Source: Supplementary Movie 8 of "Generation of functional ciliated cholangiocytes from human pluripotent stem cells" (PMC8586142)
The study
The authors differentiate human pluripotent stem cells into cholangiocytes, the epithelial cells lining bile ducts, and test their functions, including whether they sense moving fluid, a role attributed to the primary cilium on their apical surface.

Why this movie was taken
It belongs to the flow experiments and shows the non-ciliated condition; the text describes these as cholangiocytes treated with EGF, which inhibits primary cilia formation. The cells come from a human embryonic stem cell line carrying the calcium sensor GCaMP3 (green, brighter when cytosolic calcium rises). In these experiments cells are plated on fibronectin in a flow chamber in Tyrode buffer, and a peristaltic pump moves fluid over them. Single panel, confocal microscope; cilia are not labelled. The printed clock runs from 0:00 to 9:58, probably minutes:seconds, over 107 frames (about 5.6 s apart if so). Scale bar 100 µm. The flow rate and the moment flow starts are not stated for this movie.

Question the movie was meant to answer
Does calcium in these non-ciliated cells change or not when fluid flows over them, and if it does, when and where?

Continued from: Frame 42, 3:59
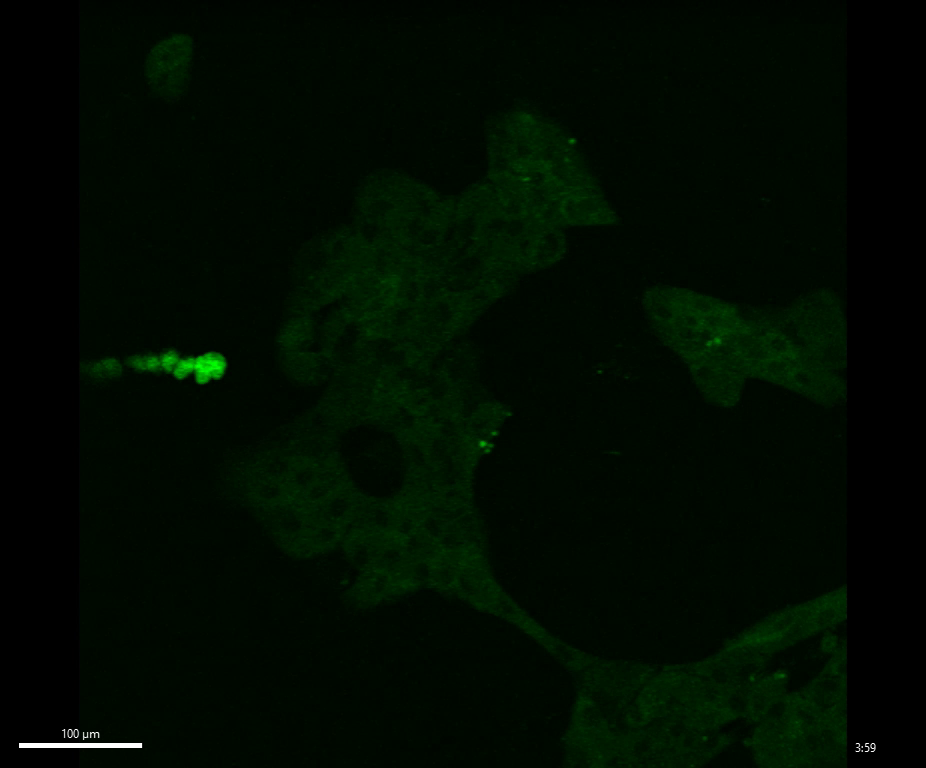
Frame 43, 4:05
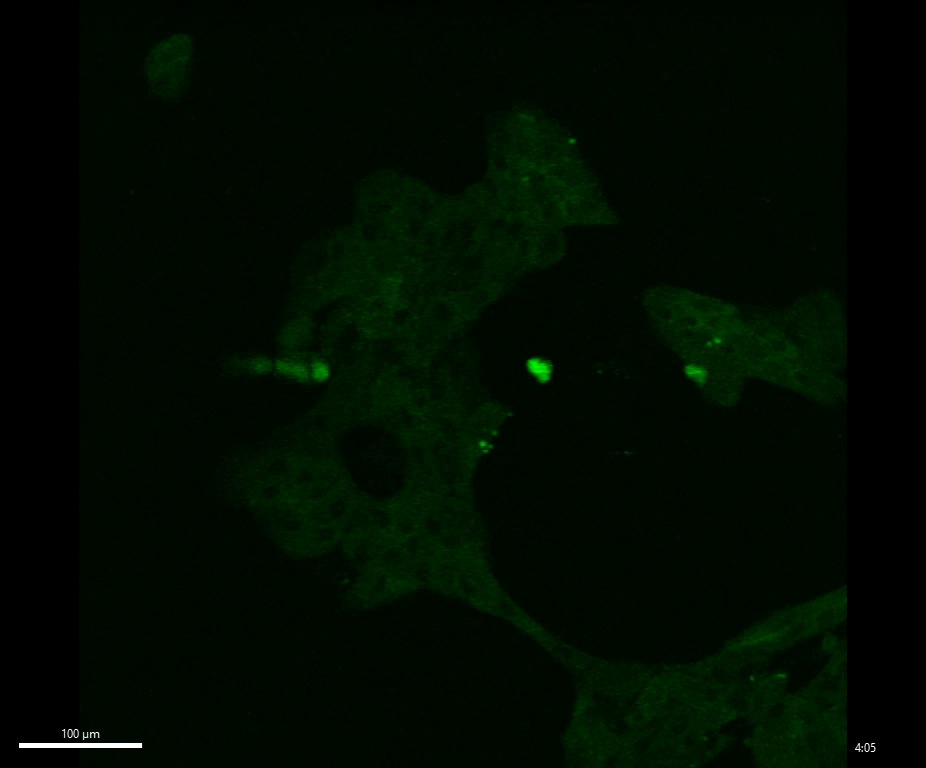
The attached cholangiocytes stay at resting calcium as the detached material reaches the main island and passes beyond it. The rim cells I flagged show no GCaMP3 rise outside the passing bodies, and no wave enters the sheet. However, the string lies over the notch between the upper and lower lobes and could hide a small response there. Physical contact is also unproven, since the bodies may be drifting just above the cells.

The string did not keep its length and order: a segmented train of about 85 µm now sits at the rim, a compact clump lies in the gap, and a dimmer one overlaps the separate patch's lower lobe. All share one flow path. This weakens the idea of an intact strip of joined cells and favours separate clumps, some perhaps imaged repeatedly, though a strip could have broken up. The bright spot on the separate patch is therefore probably a drifting body rather than a transient; if so, it should move on and leave dim cells.

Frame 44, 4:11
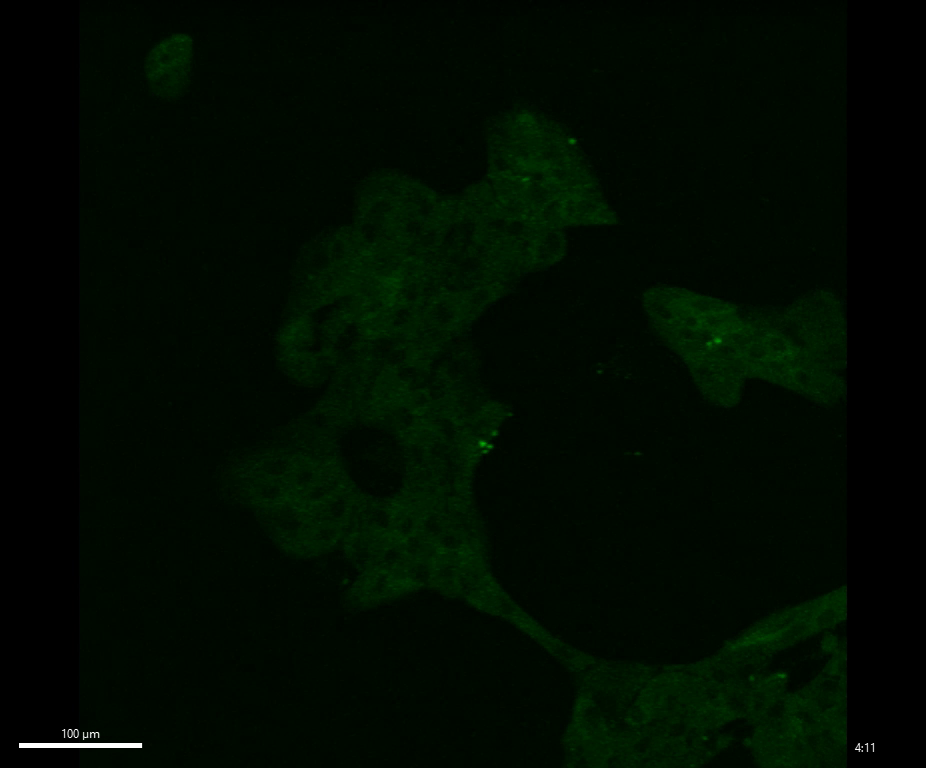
The attached cholangiocytes remain at resting calcium after the detached material has passed, about 3 min 45 s into flow. The bright spot on the separate patch's lower lobe has vanished, leaving dim cells, so it was a drifting body rather than a transient. The train has also cleared the main island and exposed the hooked rim beside the notch, which it partly covered at 4:05. GCaMP3 there is dim and close to that of neighbouring cells, and no wave spreads inward. A contact-evoked rise would probably outlast one interval, so a hidden response is now unlikely, though a very brief one is not excluded.

To leave the field within 6 s, the train would need to travel at roughly 75 µm/s, well above the 20 µm/s estimated earlier; flow may surge, or the bodies may have lifted out of focus. The sheet stays attached, and its slightly crisper nuclei and rim suggest a small focus shift rather than a calcium change.

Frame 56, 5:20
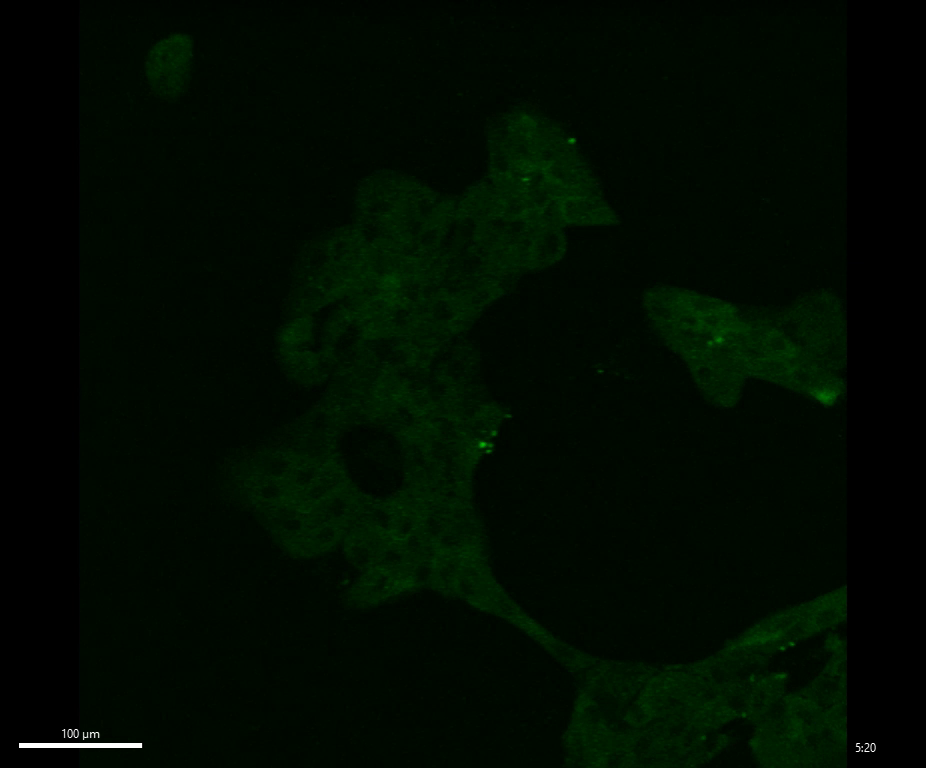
One small region of the separate cholangiocyte patch may now be responding, while the rest stay at resting calcium nearly 5 min into flow. At the patch's lower margin, a spot is faint at 4:57, bright by 5:08 and still bright in the same place at 5:20. Unlike the earlier drifting bodies, it holds its position for at least 12 s and follows the cell edge over about 20 µm, making this the strongest candidate yet for a local GCaMP3 rise.

Calcium could enter there through stretch-activated channels or membrane damage. A thickening or retracting edge, or a fragment lodged against it, would also brighten, and GCaMP3 alone cannot separate these. No wave reaches neighbouring cells, so there is no sign of signal relay.

The late, solitary onset does not look like a coordinated flow response. A fragment in the gap washes away by 4:23, and the new specks on the lower patch at 5:20 are probably debris.

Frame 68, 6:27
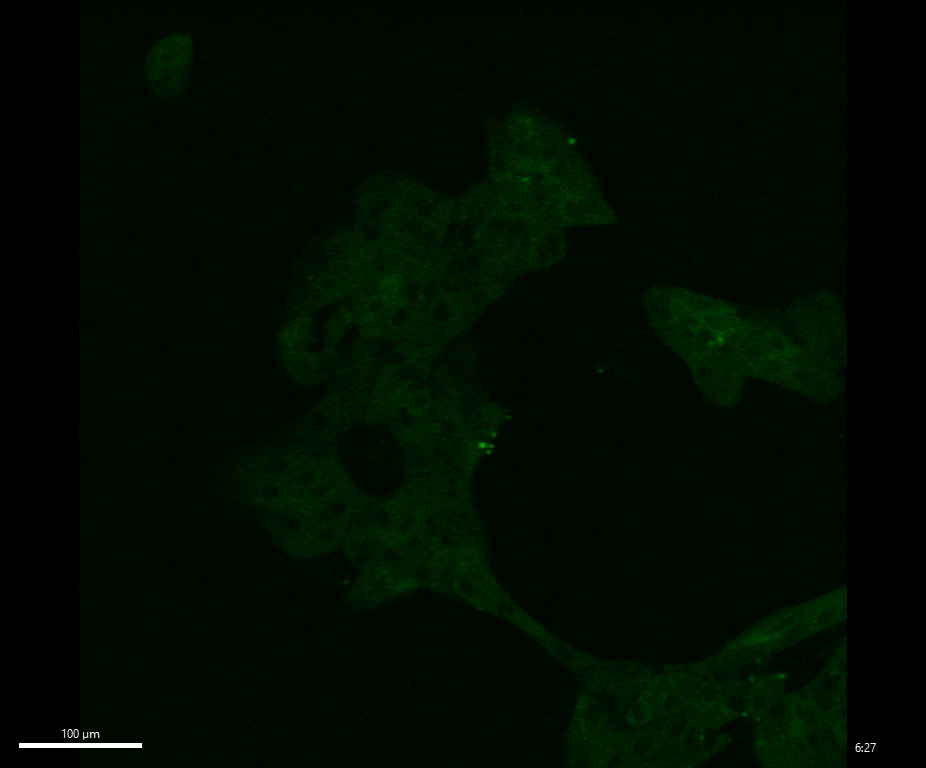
The response at the lower margin of the separate cholangiocyte patch grows, peaks and fades in place. GCaMP3 spreads inward from the cell edge to about 33 µm by 5:37 to 5:43, roughly fourfold above its resting signal, then shrinks back to the margin by 6:05. At 6:10 it flares once more as a crescent beside the same edge; by 6:27 it has gone and the edge sits a few micrometres further back. A lodged fragment would more likely leave abruptly, so a slow calcium rise in one cell, then pumping of calcium out of the cytosol or into stores, is the likelier reading. Thickening of a retracting edge could add to it, and the flare could be a body passing over.

A second candidate appears at the free edge of the main island's lower lobe. A thin band about 40 µm long brightens at 6:05 in place and fades over roughly 15 s, as a brief local calcium rise would.

No neighbours join either event, and the rest of the island and other patches stay at rest. Moving particles show continued flow, and a rounded body beside the lower patch's gap is gone by 6:27. Two isolated events are not a coordinated flow response.

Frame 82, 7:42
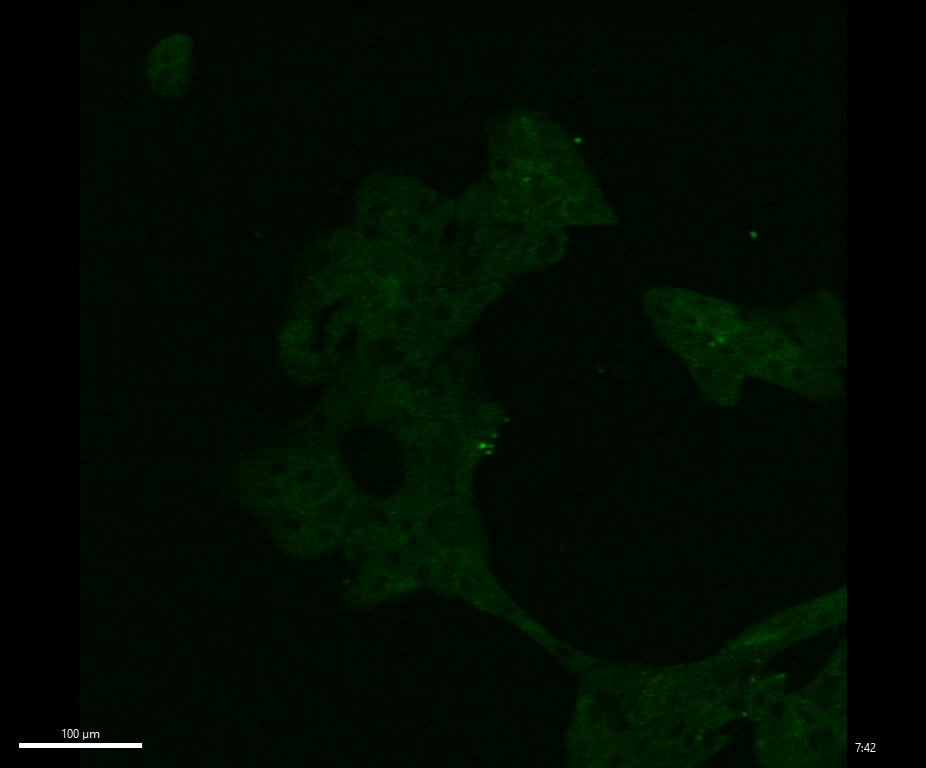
The attached cholangiocytes remain at resting calcium after a little over 7 min of flow. GCaMP3 shows no flash or spreading front in the main island, bridge, patches or lone cell, and neither the event at the separate patch's margin nor the brief band at the lower lobe recurs. If those events were calcium, they were isolated episodes at these sampled times, not the start of sustained oscillations or of recruitment of neighbouring cells.

Nuclei in the island and lone cell look crisper by 7:42 with no clear rise in cytosolic signal, which fits a small focus shift.

Drag probably still acts: a speck at the upper lobe's rim creeps about 5 µm downstream, mostly after 7:05, and a small particle appears above the separate patch at 7:42. The steady specks on the island's inner edge behave like granules or stuck debris, not calcium transients. The cells keep their outlines, so lasting adhesion accompanies this silence, although whether they could still respond to another calcium stimulus is untested.

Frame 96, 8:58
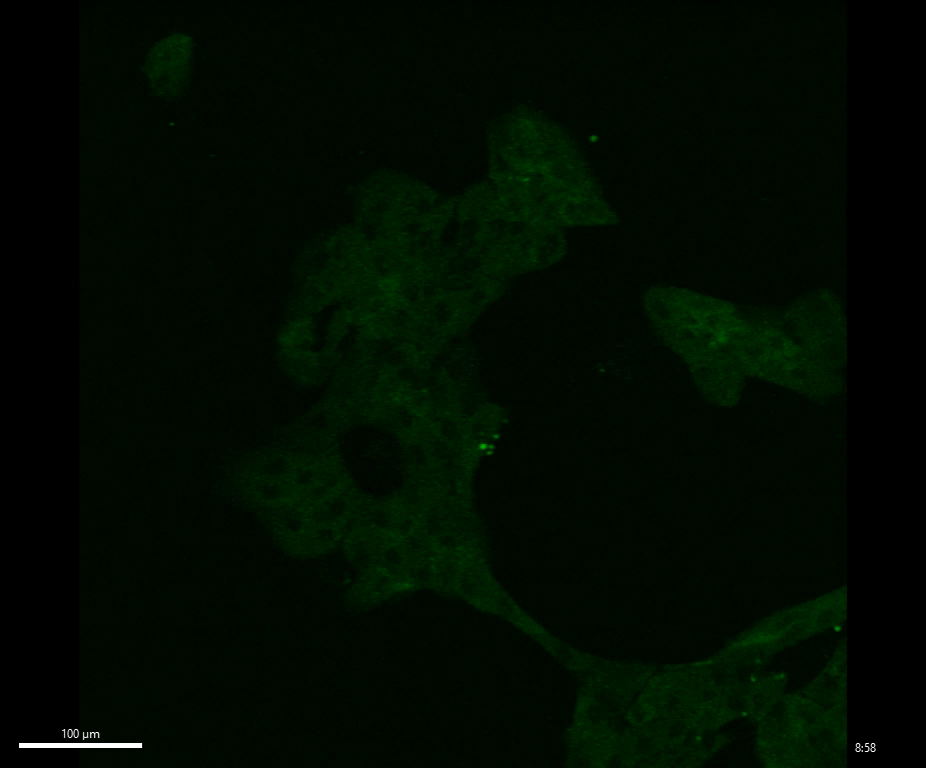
The attached cholangiocytes remain at resting calcium after about 8.5 min of flow. GCaMP3 shows no flash or wave in the island, bridge, patches or lone cell, and the event at the lower margin of the separate patch does not recur. This prolonged quiet gives no sign of a late shared response, as might come from accumulated ATP, though small or subcellular rises could escape GCaMP3.

A new bright spot appears on the strand joining the lower patch, near the field edge, by 8:47, and is brighter in the same place at 8:58. It is only about 5 µm across and the cytosol around it stays dim, so it is more probably lodged debris than a calcium transient; two time points cannot settle this.

Drag near the surface probably persists: the speck at the upper lobe's rim creeps steadily downstream by about 12 µm, now clear of the cell edge, so it is loose material rather than a granule inside a cell. The cells themselves keep their outlines.

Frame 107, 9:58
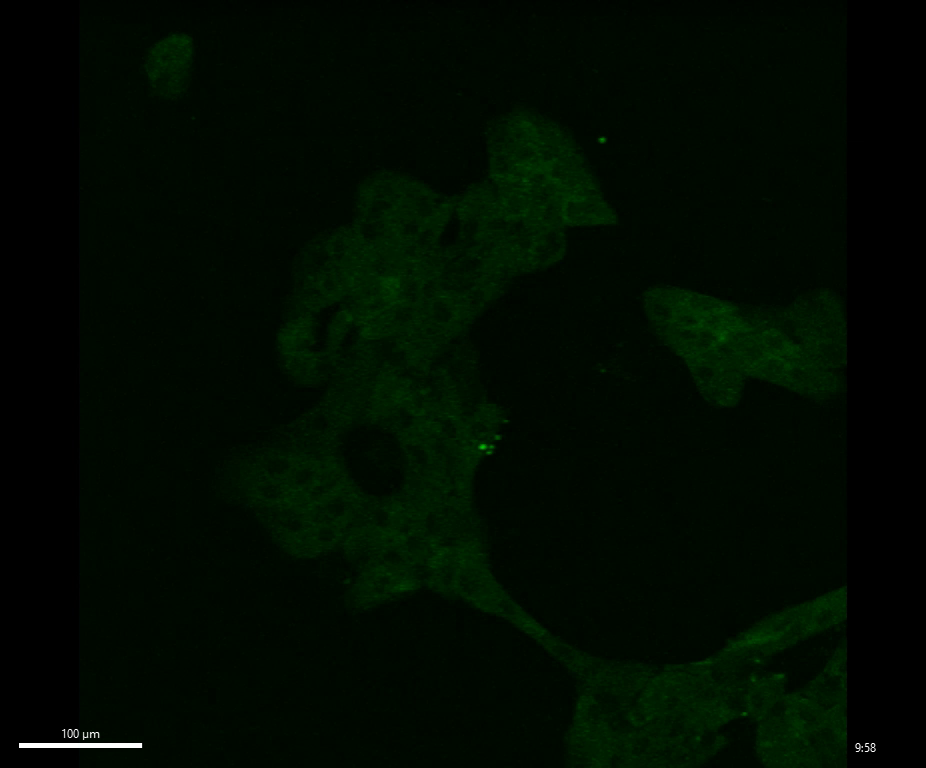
One cell region in the lower patch brightens locally while the other attached cholangiocytes end the movie at resting calcium, after about 9.5 min of flow. At the edge of the field, GCaMP3 starts to rise by 9:20, is clear at 9:25, peaks at 9:31 to 9:36 over nearly 40 µm, fades at 9:41 and is gone by 9:47. It grows and declines in one place over about 25 s and fills the cell's shape, so a local calcium transient is much likelier than a passing body. The cell continues beyond the field, so the trigger could lie outside it. Neighbours do not brighten, so no relay is visible.

The bright spot on the strand fades in place and is all but gone at 9:36, which fits lodged debris washing off. The loose speck beside the upper lobe creeps about 8 µm further, so drag probably persists.

These EGF-treated cells therefore show no shared calcium response to flow, only rare local rises in single cells. If these rises are calcium, GCaMP3 can report a change in at least some cells here, so sensor failure is a weaker explanation for the quiet sheet. The silence fits loss of ciliary flow sensing, but without cilia staining or a final calcium stimulus here, generally poor responsiveness remains possible.

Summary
Cholangiocytes line bile ducts, and from other work their apical primary cilium is thought to bend in flow and admit calcium through polycystins, with internal stores amplifying the rise. EGF was used here to prevent cilia, leaving possible routes such as stretch-activated channels or released ATP; in mouse cholangiocytes Piezo1 couples cell swelling to calcium entry and ATP release [PMC8548913]. GCaMP3 reports mainly cytosolic calcium. The cells rest from 0:00 to 0:22, and particles swept across them at 0:28 show that fluid has begun to move. A shared dip of about 6%, probably focus, recovers by 0:40. Over the next 9 min the island as a whole stays within about 4% of its pre-flow level, with no wave. Detached rounded cells or clumps pass at 0:34, 0:52, 1:20 and 3:54–4:05, with no visible response beneath them. Three local rises occur: at the separate patch's margin (about 4:51–6:21, peak 5:37–5:43), at the free edge of the lower lobe (6:05, fading over about 15 s) and in the lower patch (9:20–9:41, peak 9:31–9:36). None recruits neighbours. The spread cells stay attached, so detachment does not explain their silence.

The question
Mostly answered. Within GCaMP3's sensitivity and the roughly 5.6 s sampling, these cells show no coordinated calcium response to flow, early or delayed. In the authors' companion movie of flow over GCaMP cholangiocytes without this label (Supplementary Movie 7), nearly the whole island brightens about fourfold, rising from about 0:40 to a peak near 2:00, then declining. A change of that kind would be obvious here. The exceptions in this movie are local and begin more than 4 min after flow starts, so none is clearly caused by it. Flow onset is inferred from particles, shear is unknown, and the two movies show single islands. Without cilia staining or a final ATP or ionophore stimulus, and because EGF may do more than remove cilia, the contrast fits ciliary flow sensing but does not prove it.

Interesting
First, the local rises look like calcium in single cells. The margin event spreads inward from the cell edge to about 33 µm, nearly fourfold above rest, and fades over more than a minute apart from one flare at 6:10; the lower-patch event lasts about 25 s. I have moderate confidence that these two are calcium and less in the lower-lobe band. The margin cell's edge also draws back a few micrometres, so thickening could contribute. Co-expressing a calcium-insensitive fluorescent protein and imaging in z would separate these, and removing external calcium would test entry.

Second, detached cells drift over the sheet without evoking visible signals. Either they never touch it and release little ATP, flow dilutes the ATP, or these cells respond poorly to it. The lack of response is fairly secure; the cause is not. Measuring ATP in the outflow, adding ATP and touching cells with a pipette would test this.

Third, an oval about 65 by 50 µm in the lower lobe stays nearly as dark as cell-free areas throughout. It could be a stable hole in the sheet or a cell that has silenced GCaMP3; I cannot tell which. Membrane, nuclear and anti-GFP staining would decide.

